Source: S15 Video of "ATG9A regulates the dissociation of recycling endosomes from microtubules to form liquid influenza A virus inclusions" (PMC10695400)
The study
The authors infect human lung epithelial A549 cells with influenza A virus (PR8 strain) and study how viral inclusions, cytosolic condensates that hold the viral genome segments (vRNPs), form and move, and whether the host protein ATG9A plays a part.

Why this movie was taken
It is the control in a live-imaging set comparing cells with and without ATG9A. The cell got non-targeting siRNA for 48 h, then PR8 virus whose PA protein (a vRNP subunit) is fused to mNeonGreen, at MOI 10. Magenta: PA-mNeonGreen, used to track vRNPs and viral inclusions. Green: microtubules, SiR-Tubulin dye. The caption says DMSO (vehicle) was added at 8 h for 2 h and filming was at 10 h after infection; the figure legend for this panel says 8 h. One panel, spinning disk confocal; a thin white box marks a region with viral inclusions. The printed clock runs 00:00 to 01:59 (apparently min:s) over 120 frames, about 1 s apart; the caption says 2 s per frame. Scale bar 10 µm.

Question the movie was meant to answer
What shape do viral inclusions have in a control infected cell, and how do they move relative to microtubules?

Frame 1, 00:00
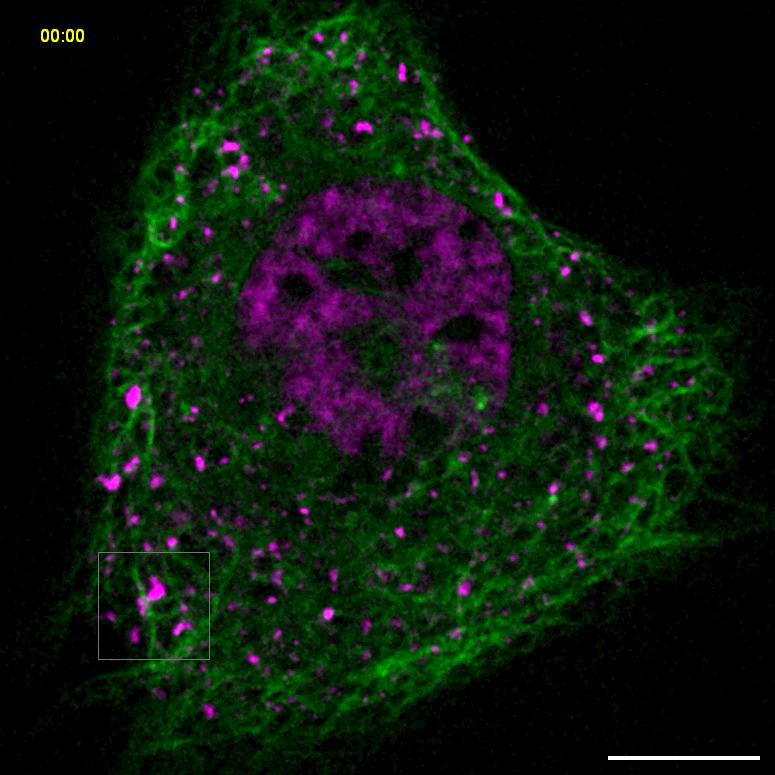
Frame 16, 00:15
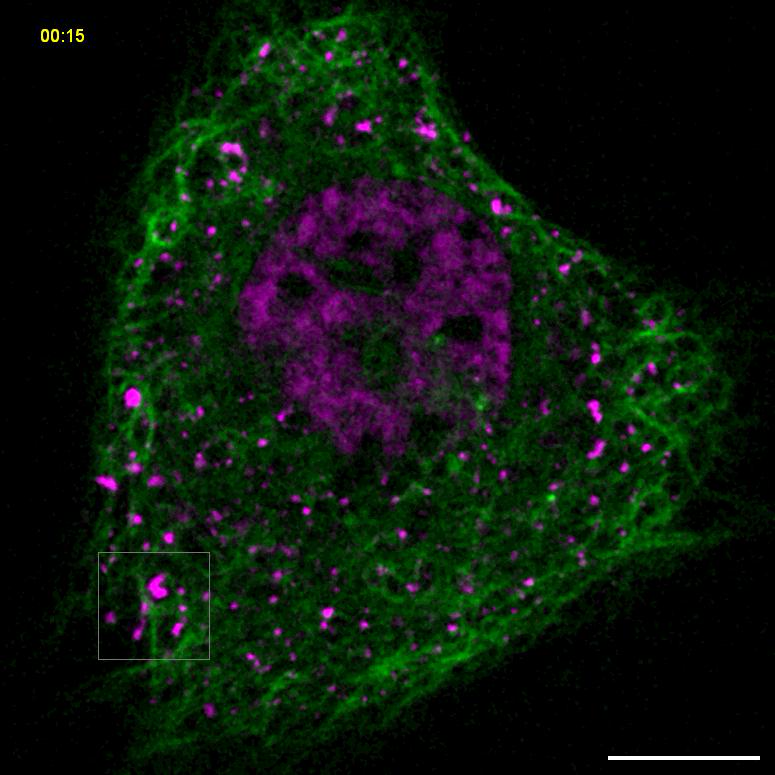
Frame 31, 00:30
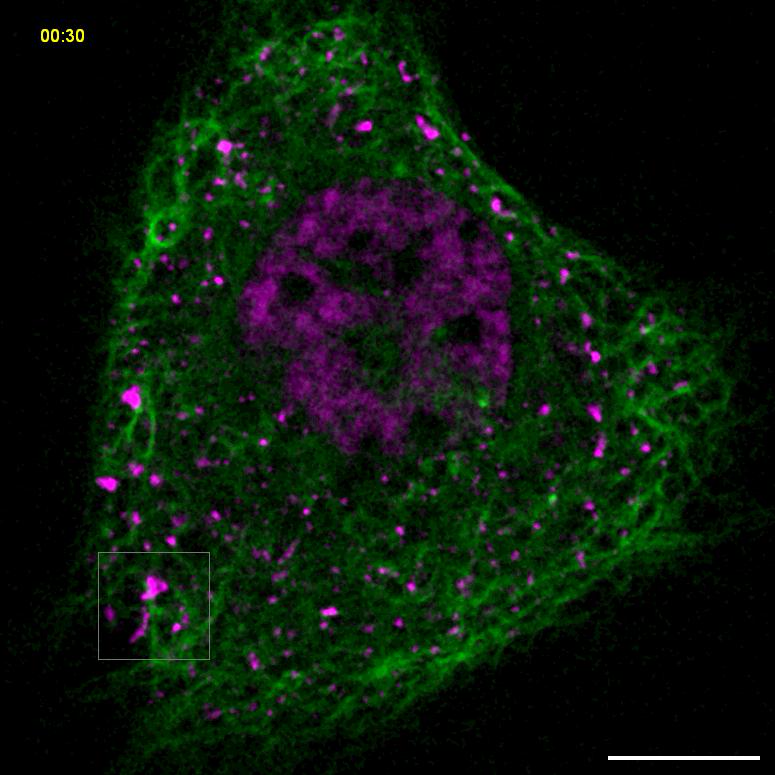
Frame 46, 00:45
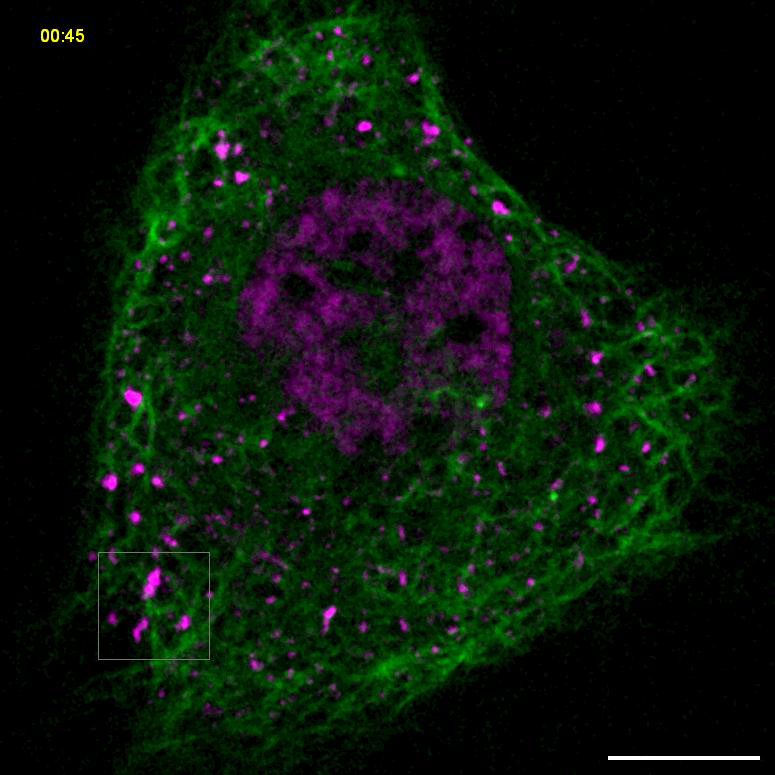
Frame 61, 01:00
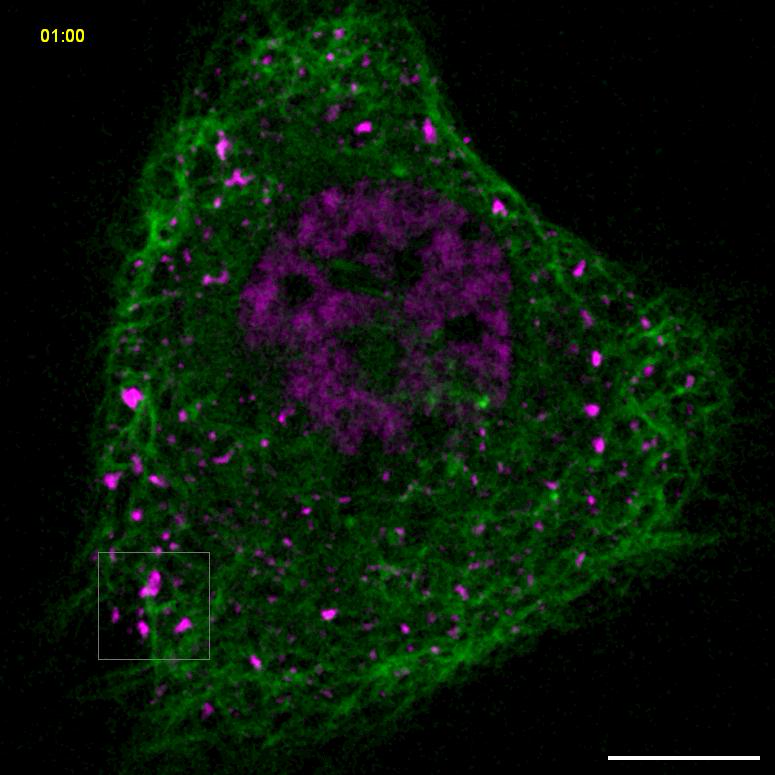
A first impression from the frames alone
PA-bearing inclusions spread as a ring around a round, PA-empty space, then collapse into a compact body. PA bodies outline a space about 1.5 µm across, slide and stretch into arcs along its rim, and the upper arc rounds up by about 00:24. A free droplet would not hold a ring shape, so the condensate probably wets the curved surface of a vesicle or organelle and then dewets. ATG9A is a membrane protein of small vesicles, so knowing which membrane inclusions sit on bears on the study. The ring is seen; the membrane is inferred.

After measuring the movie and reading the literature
Flu inclusions briefly outline a round empty space
At one place in one flu-infected cell, several viral droplets lie around a dark space about 1.5 micrometres wide for about half a minute before the ring breaks up; whether they sit on an unseen organelle or are grouped by chance cannot be told from this movie.

This is one event in one cell, and the test it most needed went against it. When puncta are moved at random with their time course kept, 5 of 35 surrogates hold a ring as long or longer, p about 0.14. Single-frame rings are no commoner than chance, and two other places pass the ring score in as many frames or more. A test for membrane cannot be run: nothing in this movie labels one.

What is seen is real signal. Influenza inclusions are clusters of viral genome particles and Rab11a vesicles that behave like liquid. In frames 1-10, three bright PA bodies surround a dark space; the mean profile is near zero at the centre and peaks about 0.8 µm out. A thin arc joins two of them in frames 6-10, and the upper body is a crescent facing the space in frames 18-21, then compacts (aspect ratio 2-2.9 in frames 11-16, 1.05 at frame 30). The field does not drift and no frames repeat.

The reader's ending needs correcting. As the upper body rounds up, a dim beaded rim still encloses the space, complete in frames 19-26 and 31-32. The lower bodies stay separate and the upper one stretches again later.

The organelle is untested. For it: arcs and crescent, judged by eye, and a space poor in tubulin dye in frames 1-10. Against it: the dye level there reaches the surround by frames 21-33 while the PA rim is still complete.

Of five other movies, one, S11, has a similar larger ring, found by eye with a different label. S16 is too dense to judge. S17, S1 and mock S13 gave nothing convincing, but my detector also missed the S11 ring.

The paper does not describe the ring; S7A Fig shows this cell with another region enlarged. It does report inclusions sliding, fusing and splitting on ER, and vesicles clustered round a double-membrane body. The nearest earlier paper, PMC6456594, reports easily deformed inclusions that seem to slide on or with ER; PMC5680169 shows viral particles on vesicles and swollen ER in fixed cells. What is left as new is one live example of bodies arranged round a micrometre-scale space.

I put an unlabelled round organelle and chance grouping at about 40% each, and wetting followed by dewetting at about 15% or less. A fast z-stack with ER, endosome and lipid-droplet markers would decide it.

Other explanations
1) Chance grouping in one plane of ordinary mobile, fusing and splitting inclusions, about 40%. For; C-shaped and stretched bodies recur at the place without a ring. Against: thin connecting arcs and a concave inner side over several frames, which the null does not score. 2) Bodies held by or moving along microtubules or ER tubules round a mesh hole, about 15%. For: faint green strand on the left side; ER sliding is reported. Against: no complete green ring; ER is not labelled here. 3) A hollow condensate with no organelle inside, about 4%; the rim is discrete bodies. 4) Imaging artefact, about 1%.

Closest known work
Nearest, opened by passages: PMC6456594: inclusions are round, deform easily, fuse and split, and in some cases seem to slide on or with ER membranes. Same behaviour on a membrane; differs in no arc round a round space in the passages read. PMC10695400 (source, opened): ER sliding, and vesicles clustered round a double-membrane structure in fixed cells; no live ring. PMC5680169 (opened by passages): vRNP components on swollen ER and on coated vesicles with an electron-lucent lumen in fixed cells; only 10% of coated vesicles were 200 nm or wider in wild-type infection, far below 1.5 µm. PMC10203268 (abstract only): condensates wet membranes in vitro. PMC12286409 (abstract only): infection remodels ER sheets where vRNPs gather without Rab11a. What is left as new is only one live, untested example of PA bodies arranged round a micrometre-scale space.

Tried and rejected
Drift, repeated frames, clipping and bleaching as causes. Single-frame ring counts as evidence: equal to null. Persistence as evidence: seemed strong against 6 surrogates, lost with 35. Moderate rim coverage as evidence: later frames without a ring score similarly. Other long-lived sites (y 560, x 102; 343,131; 649,200; 543,164) are loose puncta, some near the drawn box lines. In the second scan, the three top hits in the main movie (14, 12 and 10 samples, against 7 here) lie in or at the nucleus, and the top S11 hit is the clock; discarded. Rings with and without ATG9A: one cell each and very different density, not comparable. Not run: a null scoring arc curvature and concavity; the call budget was spent.

